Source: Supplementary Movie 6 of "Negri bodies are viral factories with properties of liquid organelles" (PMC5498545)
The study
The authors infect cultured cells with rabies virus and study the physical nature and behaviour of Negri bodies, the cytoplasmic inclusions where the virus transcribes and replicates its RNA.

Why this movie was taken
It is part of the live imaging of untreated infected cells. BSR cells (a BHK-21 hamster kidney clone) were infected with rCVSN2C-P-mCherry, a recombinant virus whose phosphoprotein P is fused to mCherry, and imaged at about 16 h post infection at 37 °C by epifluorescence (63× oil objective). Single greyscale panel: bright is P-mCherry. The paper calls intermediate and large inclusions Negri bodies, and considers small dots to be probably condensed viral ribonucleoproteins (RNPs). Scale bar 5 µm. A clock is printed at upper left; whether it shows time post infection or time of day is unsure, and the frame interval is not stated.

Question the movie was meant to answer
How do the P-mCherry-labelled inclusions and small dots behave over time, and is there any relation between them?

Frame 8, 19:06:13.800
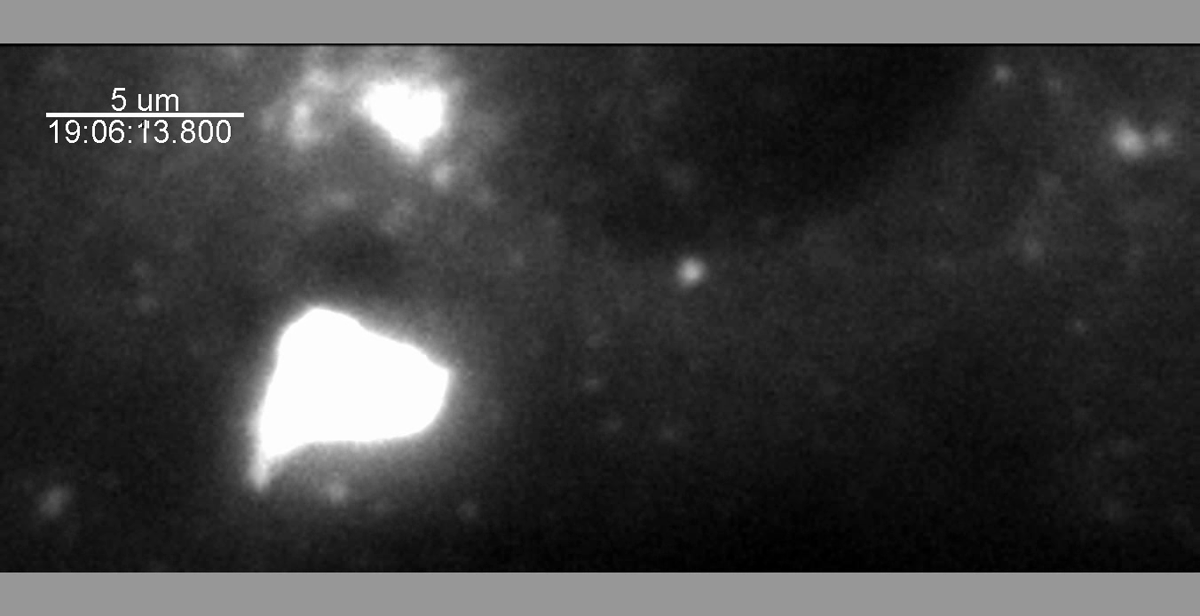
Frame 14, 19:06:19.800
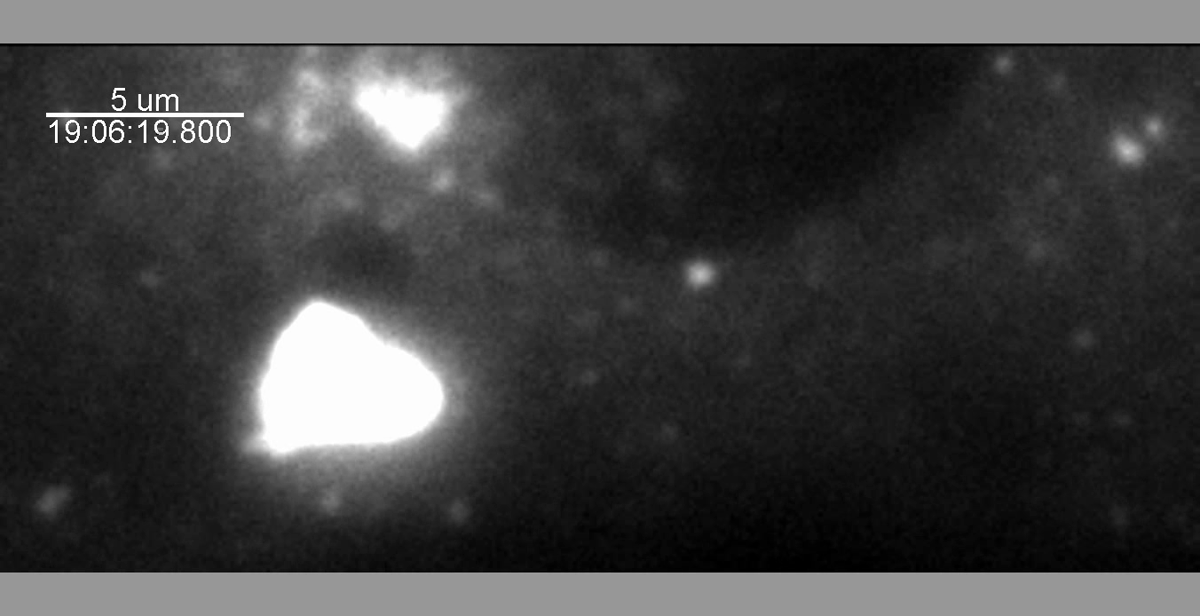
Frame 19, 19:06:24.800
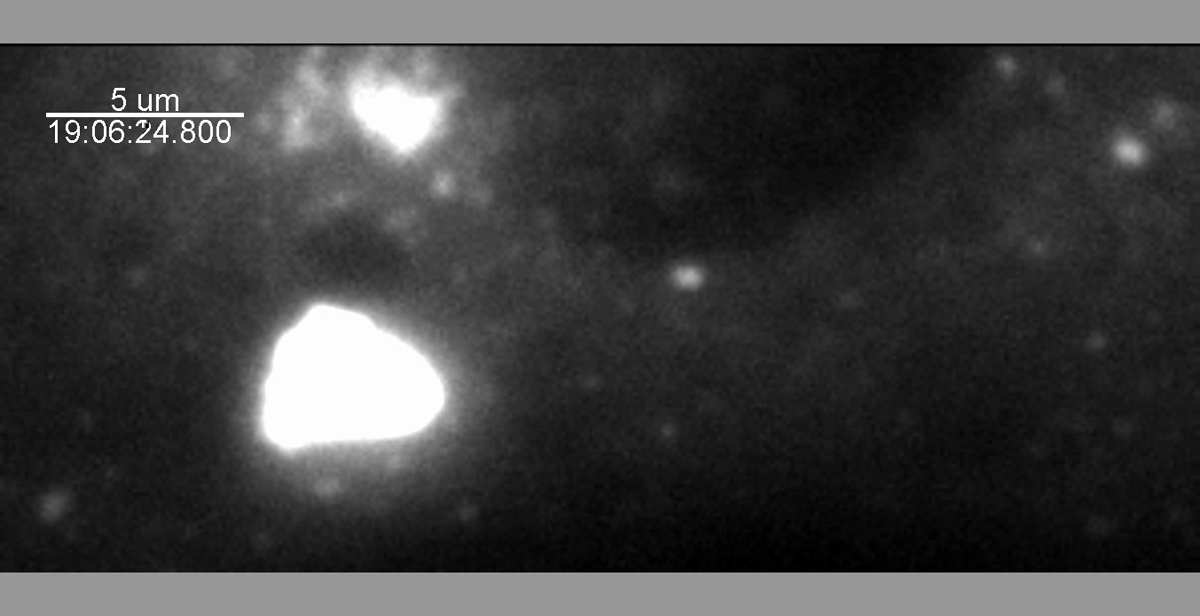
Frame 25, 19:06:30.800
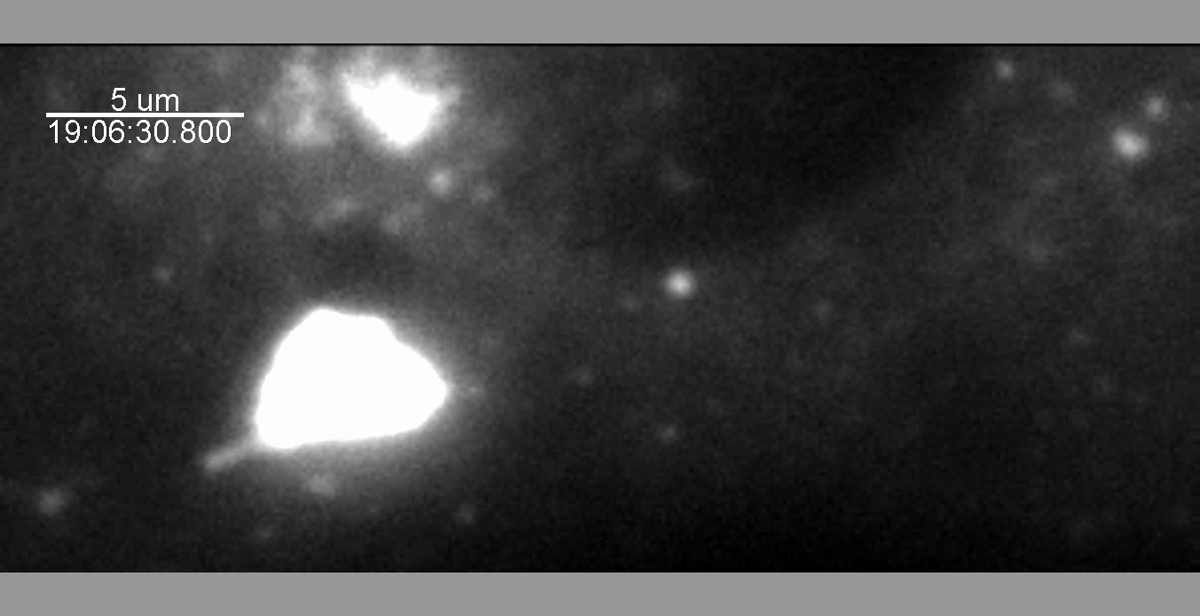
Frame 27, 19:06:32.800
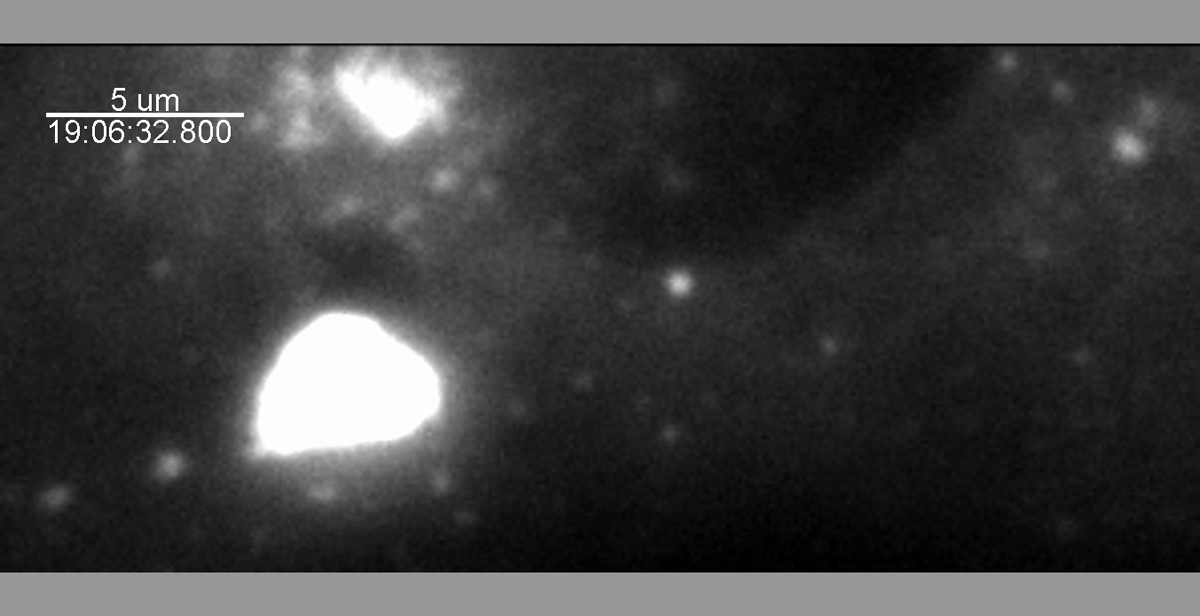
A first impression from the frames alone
Relaxation times do not match: micrometre spikes retract in 1-2 s, but the 5 µm body stays angular throughout. Seen: spikes and stubs of about 1 µm disappear within roughly 1-2 s, yet the body keeps flat sides, a corner and an apex for about 50 s. Established: capillary relaxation time of a simple viscous droplet grows roughly in proportion to size, so if surface tension alone retracted the spikes, a body about five times larger should round up in about 10 s. Inference: the body is held by surrounding structures, is coated by membrane or a stiff shell, is actively deformed all the time, or the spikes recoil elastically. Calling it simply liquid is incomplete. Other work describes membranes around later Negri bodies, and an incomplete coat could leave the corner as an exposed site.

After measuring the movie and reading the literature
Rabies factory stays angular while its spikes vanish
In one cell a large rabies virus factory keeps a lopsided outline for 50 seconds while small spikes come and go, but two of the four spike episodes leave as particles instead of retracting, so the contrast does not test whether the factory is liquid, and what keeps it out of round was not tested.

The decisive tests are missing. No membrane or cytoskeleton was labelled, no constraint was removed, and the single usable fusion is ambiguous. The cause of the angular shape is therefore untested, and everything below rests on one body per movie.

A liquid inclusion should round up, and a larger one should take longer. The reader saw small spikes vanish within a second or two while the large body stayed angular.

The angular body is real. Its axial ratio is 1.34 ± 0.04 through frames 1-50, similar at three thresholds, so clipping of the bright core does not create it. The direction of elongation is largely held. It is not frozen: it turns 15-20 degrees, its circularity rises from 0.87 to 0.91, and the drift is steady.

The spike half is weaker. Of four clear episodes, two leave as separate dots (frames 25-26 and 26-28), one is ambiguous, and one, frames 8-10, looks like plain shortening. The authors use this movie in Fig. 5a and mark such events as RNP ejections. Scaling spike loss up to the whole body as if it were capillary retraction is unsafe.

Elsewhere, a standing elongation is clear in one of four other movies measured. The unsaturated Movie 7 body is above 1.2 in 76% of frames over 300 s, but near round in the rest. Once it went from 1.62 to 1.34 in about 2 s, although a notch was closing then; its other excursions took 3-15 s. Movie 1 at 15 h stays at 1.05, and the N-P-only inclusion is mostly round.

Fusion in Movie 2 could have calibrated the liquid. One pair rounds within 10-20 s, but was joined under the threshold for about 90 s before. If those 90 s were slow fusion, a free 4 µm body would take minutes and no mismatch would remain. This keeps slow relaxation as a serious rival, at about 25%.

I favour a fluid body held out of round by its surroundings, at about 50%. Membranes are one candidate: the paper's EM shows a lobed body among membranes at 24 h, and a later study describes envelopment and shape loss. But the 16 h example is largely rounded. Lobed bodies under nocodazole, seen by eye, argue against microtubules alone.

The paper reports the ejections, late shape loss and reversible deformation. What is added is small: a measured, largely held elongation in two live bodies, and a spike count. It neither requires elastic spikes nor overturns the liquid description.

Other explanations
1. Slow viscous relaxation seen over too short a window (about 25%). For: circularity rises during the movie; the slow reading of the single fusion. Against: AR ends where it began (about 1.34) and Movie 7 is elongated in most of 300 s.
2. Membrane coat or stiff shell, possibly incomplete (about 15% as main cause). For: source EM at 24 h shows a lobed body among membranes; liposomes surround P droplets in vitro. Against: the 16 h EM example is largely rounded; no label here; outline keeps changing. Overlaps with the leading reading.
3. Partly gelled body (about 6%). For: P droplets gel on ageing; FRAP in Negri bodies reaches only 78 ± 8% at 2 min. Against: shape changes over seconds in Movie 7 (one body).
4. Clipping, or bodies overlapping in depth, as the whole cause (about 4%). Against: three thresholds agree; Movie 7 is unsaturated and non-round. Overlap in depth cannot be excluded in Movie 6.
Elastic recoil of spikes: untested at 1 s; not required, since 2 of 4 episodes are departures.

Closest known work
Nearest: PMC5498545 (source, opened): same movie; reports ejections, late non-spherical membrane-associated bodies and reversible deformation. PMC9767369 (opened, passages): restates late envelopment by a double membrane and loss of spherical shape; P droplets fuse and round, gel on ageing, and associate with liposomes. PMC7835873 (opened, passages): review; fused inclusions of rabies, VSV and measles relax to spheres. Not opened, abstract opening only: PMC6123442 (VSV compartments as liquids), PMC8887900 (plant rhabdovirus P granules tethered to ER/actin). Left as new: only a measured description, in 2 live infected bodies, of elongation whose direction is largely held over 50 s and 300 s, and a count of which spikes depart.

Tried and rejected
First contour script seeded the wrong region and measured background in most frames (discarded; rerun as). Movie 2 AR peaks after about 3200 s rejected as relaxations: neighbours merge with the body under the threshold (area jumps). Of 5 automatic fusion candidates in Movie 2, only one sequence was usable, as an ambiguous bound. Movie 11 excursions (3-5 s decay for the largest) not used as clean relaxations: they coincide with dimming and area loss. One literature search for cytoskeletal deformation of condensates returned nothing relevant; that is not evidence of absence.

